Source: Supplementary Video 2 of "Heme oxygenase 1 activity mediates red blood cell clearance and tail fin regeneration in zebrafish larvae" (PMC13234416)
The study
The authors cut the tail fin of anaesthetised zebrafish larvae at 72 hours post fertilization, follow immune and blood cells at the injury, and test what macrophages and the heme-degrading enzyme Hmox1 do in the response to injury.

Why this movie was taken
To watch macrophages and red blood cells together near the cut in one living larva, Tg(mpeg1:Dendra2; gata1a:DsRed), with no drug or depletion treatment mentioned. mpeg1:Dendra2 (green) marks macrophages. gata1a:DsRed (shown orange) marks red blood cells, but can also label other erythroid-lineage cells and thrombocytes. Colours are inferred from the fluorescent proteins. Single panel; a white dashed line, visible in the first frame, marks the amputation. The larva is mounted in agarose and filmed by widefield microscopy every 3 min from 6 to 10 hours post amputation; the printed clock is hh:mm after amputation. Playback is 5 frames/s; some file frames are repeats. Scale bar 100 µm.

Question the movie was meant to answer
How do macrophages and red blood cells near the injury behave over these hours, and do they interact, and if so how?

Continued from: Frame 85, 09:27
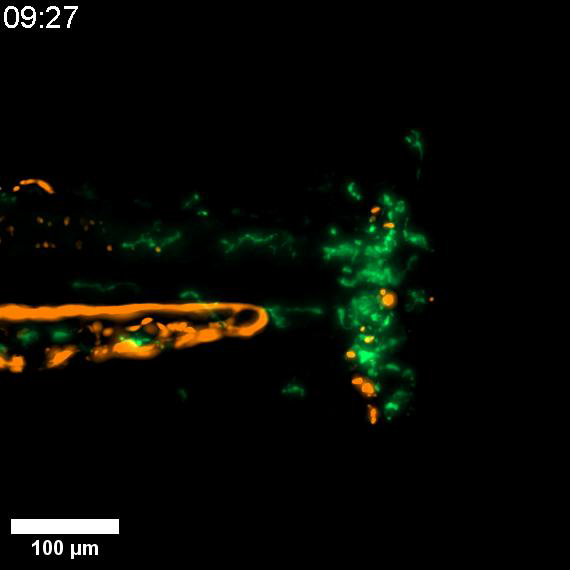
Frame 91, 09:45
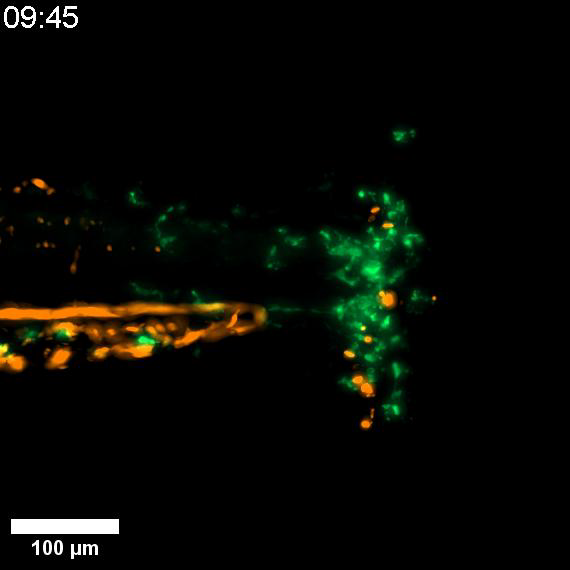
Two touching stray red cells, or a cell and a fragment, part without visible macrophage help. The lowest DsRed body had been pressed against a small piece just dorsal of it. Between 09:30 and 09:33 that elongated pair becomes a rounder ventral body, displaced about 8 µm, and a thin remnant, still about 10 µm apart at 09:45. The two carry roughly the DsRed each had before they met, so separation is likelier than fragmentation. The nearest obvious macrophage is roughly 20 µm away; tissue shifting or traction by unlabelled cells is possible. DsRed bodies that appear to divide therefore need not be being eaten.

The macrophage below the vein crawls about 50 µm woundward, nearly 3 µm/min, and by 09:45 abuts the pair of DsRed bodies just above, with no clear engulfment. The brightest clump persists, its small piece now pressed against it.

Another macrophage moves from the artery's dorsal side onto the vessel by 09:30, sending processes toward the loop. Its Dendra2 overlap holds as blood streaks change, fitting wall contact. The thin process again links vessel turn and cluster, while the intersegmental vessel fills at 09:33 and largely empties by 09:42.

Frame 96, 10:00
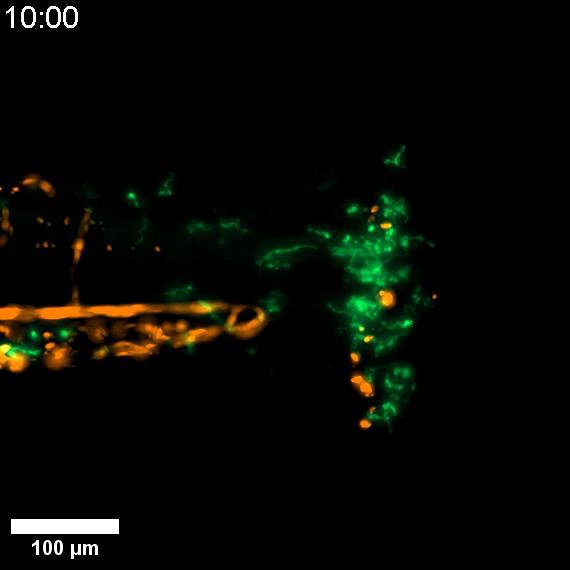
Macrophages are still exchanging between vessel and wound, and one now probes the recently separated lowest DsRed pair. By 09:51 Dendra2 signal lies between the two bodies as it disappears beside the pair above, so the newly arrived macrophage may have moved on. At 09:54 it caps the round body, but by 09:57 it has slid off, and a branched wound-edge cell reaches toward the pair by 10:00. The round body keeps its shape and DsRed, so this close contact ends without engulfment. One small body above shifts about 6 µm toward the cluster, perhaps nudged or pulled.

The thin process linking the cluster to the vessel turn shortens toward the turn, leaving a compact macrophage there by 10:00. This favours a cell withdrawing from the wound, without visible DsRed. A plexus macrophage also crawls roughly 40 µm tailward, leaving its overlapping blood signal behind.

The intersegmental vessel fills, fades and refills, so perfusion remains intermittent. The brightest clump and its attached piece endure; after four hours, repeated contact is well supported, but complete uptake or digestion of a red cell remains unproven.

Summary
After the tail-fin cut, macrophages crawl into the wound, where DsRed-positive bodies, probably red cells lost from broken vessels, lie outside the circulation. A dense macrophage cluster was already present at 06:00, so the movie misses first recruitment. Over four hours, macrophages arrived from the fin folds and along the trunk midline, typically at 2-5 µm/min, while others patrolled the wound or moved back toward the vessels. Dendra2 over the wound stayed flat from 06:18 to 08:33, then rose by about a fifth by 10:00 as it fell along the trunk, so late arrivals outnumbered departures.

Most stray bodies barely moved. One isolated body vanished between 06:33 and 06:36, while the dorsal clump lost over a quarter of its DsRed between 06:30 and 06:36. Another body split and disappeared by 07:03, and a small piece shifted about 22 µm through the cluster at 08:24-08:30. The lowest body met a small neighbour by 08:48 and parted from it at 09:33. The brightest clump persisted to 10:00, little changed in size.

Upstream, blood kept passing through the artery-to-vein turn while plexus channels and the intersegmental vessel filled and emptied. The turn did not advance visibly toward the wound. In digested red cells, heme passes to the macrophage's Hmox1 for breakdown (PMC6171960), but this movie does not report Hmox1 activity.

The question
The movie answers it partly. Macrophages gather among stray red cells, repeatedly approach them and probably touch them. Contact often leaves the red cell intact: one capped the lowest round body at 09:54 and had slid off by 09:57.

Uptake is plausible but unproven. The two best cases are the boxed body, overlapped by Dendra2 from 06:39 to 06:51 and met by a macrophage process before it split and vanished, and the small piece that moved at crawling speed under Dendra2 at 08:27-08:30 and stayed mostly overlapped afterwards. The first could be nibbling or self-fragmentation; the second isn't clearly enclosed. The brightest clump is a weaker case, because its overlap was strong at 06:00 and 09:00 and weak at 07:06 and 10:00 while the clump persisted. Plexus overlap changes with passing blood (06:45-06:48, 09:15-09:18), so widefield overlap alone cannot show engulfment.

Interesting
First, the isolated DsRed body disappeared within 3 min without visible enclosure. Some stray red cells may lyse, exposing macrophages to free haemoglobin rather than whole cells. My confidence is low, because it could have left focus or detached. Fast confocal stacks with a membrane marker and a heme sensor would test this.

Second, red cells repeatedly filled and left the plexus channels and the intersegmental vessel. The two alternated only weakly, but from about 06:45 the plexus held roughly twice the red-cell area it had before. Pressure changes, transient plugging or channels opening near the cut could do this. I am confident of the filling changes but not their cause or link to injury. High-speed imaging of cut and uncut larvae, with vessel walls and heartbeat recorded, would separate these.

Third, macrophages travelled away as well as in, crossing the artery at 08:45-09:06 and withdrawing toward the turn by 10:00, without visible DsRed. Reverse migration and crawling along the outside of vessels are known in larval injuries (PMC7604347). I am fairly sure of two-way movement, less so of each cell's origin. Photoconverting Dendra2 in wound macrophages would trace where they go and whether red-cell contact alters their departure.

